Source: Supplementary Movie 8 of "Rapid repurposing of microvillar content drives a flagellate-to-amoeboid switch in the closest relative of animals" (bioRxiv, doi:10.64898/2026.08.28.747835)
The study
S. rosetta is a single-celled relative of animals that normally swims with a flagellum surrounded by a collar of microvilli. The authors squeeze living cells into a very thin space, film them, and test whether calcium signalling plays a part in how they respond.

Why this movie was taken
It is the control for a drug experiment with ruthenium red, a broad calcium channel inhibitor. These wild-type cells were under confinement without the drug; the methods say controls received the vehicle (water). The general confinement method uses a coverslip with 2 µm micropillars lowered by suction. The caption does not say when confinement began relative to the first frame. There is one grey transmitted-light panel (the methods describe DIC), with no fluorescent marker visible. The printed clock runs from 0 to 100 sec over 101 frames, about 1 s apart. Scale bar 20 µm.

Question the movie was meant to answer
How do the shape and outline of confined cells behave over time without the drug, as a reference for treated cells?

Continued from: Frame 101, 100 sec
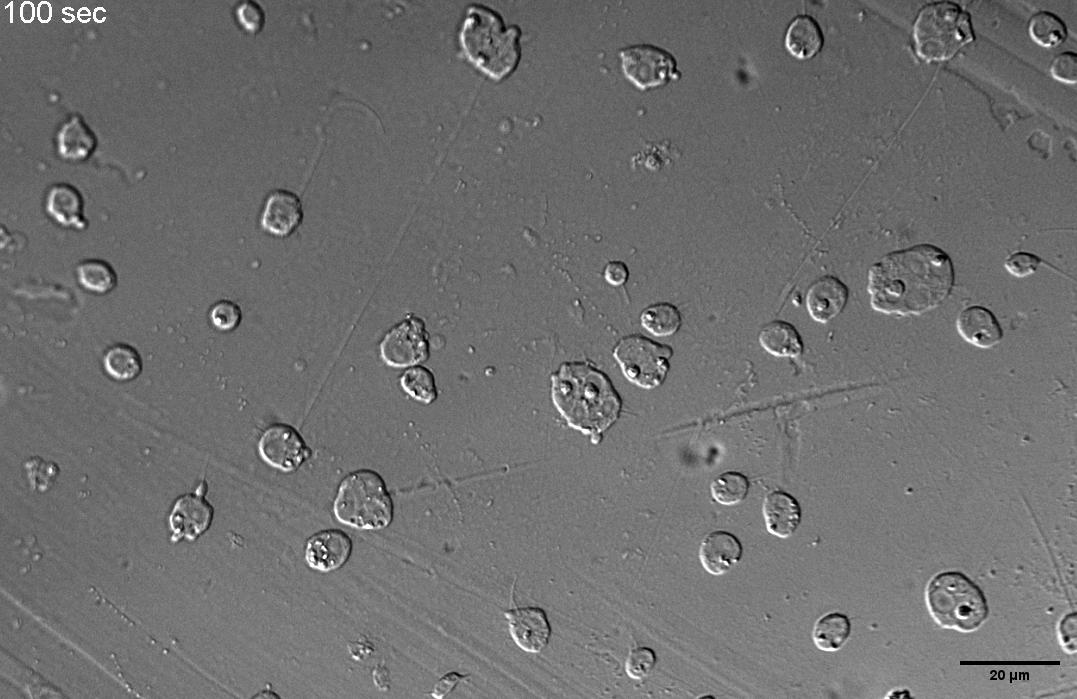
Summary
Confinement squeezes *S. rosetta* cells between surfaces. A contractile actin cortex, which the authors report forms only on confinement, probably raises pressure, so weakly supported membrane bulges out and later retracts; actin, myosin and calcium are not visible here. The population is mixed from 0 sec. The central cell keeps remodelling its margin, with points by 23 sec, a scalloped edge by 56 sec, and repeated lower-end protrusions ending in a necked knob at 100 sec. The broad flattened cell forms a squared corner by 23 sec that later breaks into smaller lobes and flattens. The two-lobed cell deepens a notch and carries a side lobe from about 50 sec to the end. Many smaller cells stay compact, and none clearly migrates.

Several flagella keep moving, but the lower-left cell's visible flagellum falls from about 20 µm at 0 sec to about 11 µm at 46 sec and 5 µm at 100 sec, while a swelling grows at its base from about 40 sec, so it is probably being withdrawn.

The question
Without the drug, confined cells respond unevenly. A subset repeatedly produces small lobes, points and notches, mostly a few micrometres or less. Many reverse within 10 to 20 seconds, but some last, such as the two-lobed cell's side lobe, while other cells remain smooth. The central cell at 23, 56, 82 and 100 sec, the two-lobed cell at 0 and 56 sec, and the flattened cell at 0, 23 and 100 sec show this best.

The movie answers the descriptive question clearly for these 100 seconds, but only partly as a reference. The start of confinement is unknown, there is no unconfined baseline, and later behaviour is unseen. In the companion ruthenium red movie most cells keep smoother, rounder outlines, with a few still angular, which is the contrast this control is meant to reveal. This movie alone cannot show that calcium causes it.

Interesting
1. The lower-left cell's flagellum shortens by roughly 0.15 µm per second as its basal swelling grows (0, 23, 46, 56, 82, 100 sec), while the body continues to form lobes. The cell may be drawing its axoneme and flagellar membrane inward at the base. In *Naegleria*, flagella mainly fold onto the cell surface and fuse with it (PMC11772885); no such folding is visible here. Confidence is fairly high that the shortening is real, because the body stays sharp and the long curved flagellum keeps its length, but lower for the mechanism. Labelled tubulin and membrane, imaged in depth, would test this.

2. The central cell protrudes three times along its lower end (29 to 46, 62 to 82, 84 to 100 sec), at points 2 to 3 µm apart. A stretch of weak cortex or membrane attachment could bias blebbing there. I am confident about the recurrence but less so about the cause. Live actin and membrane markers, with laser ablation of cortex elsewhere, would test it.

3. The broadest cells, including the flattened one, contain two or more rounded internal bodies and cover roughly three times the area of typical neighbours. They could be fused or multinucleate cells, or single flattened cells with vacuoles. Confidence is low. DNA and membrane stains, with volume measured before and during confinement, would separate these.

